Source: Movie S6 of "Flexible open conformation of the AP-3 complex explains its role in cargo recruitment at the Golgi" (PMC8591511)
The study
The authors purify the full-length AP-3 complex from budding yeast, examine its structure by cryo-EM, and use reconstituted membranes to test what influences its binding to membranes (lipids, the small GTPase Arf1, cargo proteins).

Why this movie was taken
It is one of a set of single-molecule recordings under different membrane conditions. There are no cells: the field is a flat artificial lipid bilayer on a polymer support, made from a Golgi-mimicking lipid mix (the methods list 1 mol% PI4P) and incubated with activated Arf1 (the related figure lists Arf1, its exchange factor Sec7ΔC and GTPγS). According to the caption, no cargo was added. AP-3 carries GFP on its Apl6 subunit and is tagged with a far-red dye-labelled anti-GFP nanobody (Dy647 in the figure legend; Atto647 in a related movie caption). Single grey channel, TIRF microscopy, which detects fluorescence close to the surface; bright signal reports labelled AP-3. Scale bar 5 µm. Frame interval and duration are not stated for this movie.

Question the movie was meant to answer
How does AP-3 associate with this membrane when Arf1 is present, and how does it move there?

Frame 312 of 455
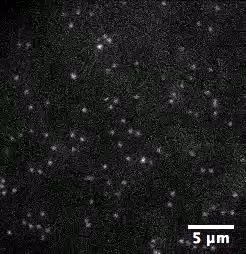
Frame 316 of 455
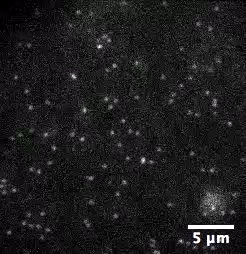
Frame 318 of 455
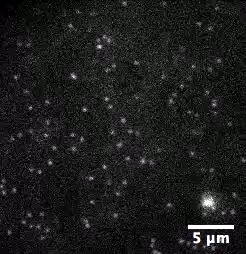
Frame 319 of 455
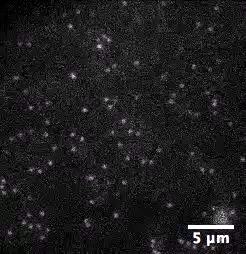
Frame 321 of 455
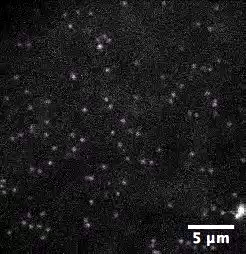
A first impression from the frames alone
One AP-3 may replace another about 0.2 µm away, with both lit together for a few frames. The notes say the complex that brightened at 312 returned to normal brightness at 317 and kept its site. The close-ups suggest that it did not quite keep it. From about 117 to 299 the left member sits clearly higher than its partner, so the pair is tilted. During the bright episode (312, 316) its centre lies in between. From 321 to 364 the pair is almost level, so the left member has shifted by roughly 0.2 µm by eye. Its partner and the fixed pair farther right do not shift. One reading fits the brightness and position together: a second AP-3 lands beside the first, the two add up for about five frames, then the original leaves or bleaches and the newcomer stays until about 400. This would be overlapping occupancy followed by handover at one binding patch, and it would be hidden if brightness alone were scored, making one long stay out of two. A small slip of one complex plus a dye change is the main alternative.

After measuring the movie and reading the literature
Two neighbouring AP-3 spots briefly overlap: probably chance
What looks like one protein complex that brightens and slips sideways is really two labelled spots about a quarter of a micrometre apart, lit together for eight frames, but this single case (1 of about 45 full-size appearances) is no more than chance could give, so it does not show that one complex replaces another.

Replacement of one AP-3 by another cannot be tested in this one-colour movie: it needs two colours, a bleaching control and a range of free AP-3. The tests that could be run do not support it. What remains is one well-measured event.

The movie shows labelled AP-3 sitting almost still on an Arf1-coated Golgi-like membrane. The first reader saw the left member of one pair brighten near frame 312 and end about 0.2 µm away, and proposed overlap followed by handover.

The pixels bear out the description. The spot sits at y = 158.9 px before 309 and at 161.2 px late in the movie, while its partner and two neighbours stay put. Difference images place 108 units of new light at the final site at 309, 109 units of lost light at the original site at 317, and 114 units lost at the new site at 400. The sites are 0.25 µm apart and both are lit for eight frames, with the total doubling from 127 to 236. Two fixed sites fit the bright image to the noise floor, where a point or a round blob does not. A free ellipse fits equally well, so the case rests on the matched steps as well as shape. Two labelled emitters is the best reading.

Handover is a wider claim. First, about a quarter of the old light stays for over 30 frames, so the first complex may have partly bleached, or a dim companion stayed. Second, 6 of 45 full-size landings fall 0.16-0.49 µm from a spot, with 4.6 expected. Third, 1 of 45 was followed within ten frames by a neighbour's loss, with 0.17 expected (p = 0.17), in a test chosen after seeing this pair. The detector recovered 25 of 25 synthetic handovers with this overlap, but only 9 of 25 with a four-frame overlap, so brief ones would be missed. Same-site on/off steps are common, so even landing and unbinding are inferred.

The other movies do not help: S5 and S4 have 7 and 3 full-size landings and no such pair, and S7 is a drawn overlay.

The source paper uses this movie for recruitment. The text read and Figure 7 give projections and densities, not dwell times or exchange; three supplements are structure validation reports. The nearest known work is RPA exchange on DNA, shown by varying free protein.

The practical point is ordinary: here, brightness-only or nearest-position linking would join two AP-3 stays into one.

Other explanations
- One AP-3 slips with a dye change: about 2%. Against: doubled sum and matched steps at two sites. For: an elongated single blob fits the bright image as well as two sites do.
- A visitor sits at the new site for 8 frames, then leaves just as the old complex slips there: about 2%. It needs coincidences in time and in position to 0.1-0.2 px.
- Within the two-emitter reading, the old complex stays and loses most of its dye signal: about 40%. For: the 27% remainder and uneven earlier light, 75 in 85-92 against 123 in 93-116.
- Within the two-emitter reading, a dim third emitter shares the old site and the main one unbinds. For: a small extra step of about 21 filtered units near frame 93. Not separable from the previous rival.
- The new emitter was already bound but dark and lit at 309: not excluded. For: same-site on/off steps are frequent.
- Linked displacement: about 5%. Against: chance-level counts, and it would need a shared patch 0.25 µm wide.
- Drift, codec or splice artefact: under 1%. Neighbours fixed, controls null, frame noise always changing. The partner dims by about 20 units in the episode, unexplained but far below 108. An out-of-focus blob passes elsewhere at about 316-325 (supplied stills).

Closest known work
- PMC3912175 (opened by keyword): nearest known. RPA on single-stranded DNA is displaced by free protein, seen by single-molecule imaging. Same kind of claim; there shown by varying free protein on a shared DNA lattice. Here there is one unproved event on a membrane. What is left as new is only the AP-3 setting, and replacement itself is not shown.
- PMC8591511 (source, opened). Same material; AP-3 self-association with cargo, no turnover of neighbours without cargo.
- PMC4671060 (opened by keyword). C2 domains hop on supported bilayers by brief bulk excursion; relevant to a side finding, not to this overlap.
- PMC13178560 (opened by keyword). AP3:ARF1 coat with cargo and PI(3,5)P2; no single-molecule exchange in the passages returned.
- PMC3973338 (seen in a check, not opened). Concentration-dependent unbinding from DNA.
- No AP-3 replacement report turned up in six searches.

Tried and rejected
- Partner fit in a small window was unstable; replaced by a wider window with the partner fixed.
- A check returned nothing; rerun as checks. The early vertical pair fit diverged; refitted in a check.
- Threshold 15 in S6 gives 6 pairs among 181 landings: this one plus five weaker. Three of those lie in one crowded patch near (196-201, 115-123), and the others have unequal steps or separations near the localisation limit; not counted as repeats, though not each fitted.
- S4 at threshold 8 gives 22 pairs among 588 landings, near noise; rejected.
- Free ellipse against two sites: not decisive by shape alone.
- Newcomer's origin: no full-size loss within 45 px at 307-311, only small ones (17 and 25 filtered units) at 308, so no sign that it hopped from a visible neighbour.
- Side finding, not pursued: losses and landings within ±1 frame and 3-12 px exceed chance (13 against 1.2; 3 against 0.36 for full-size steps), and the old spot itself appeared at 81 as one about 1.1 µm away vanished. Short hops are possible; moving out-of-focus blobs were not excluded.

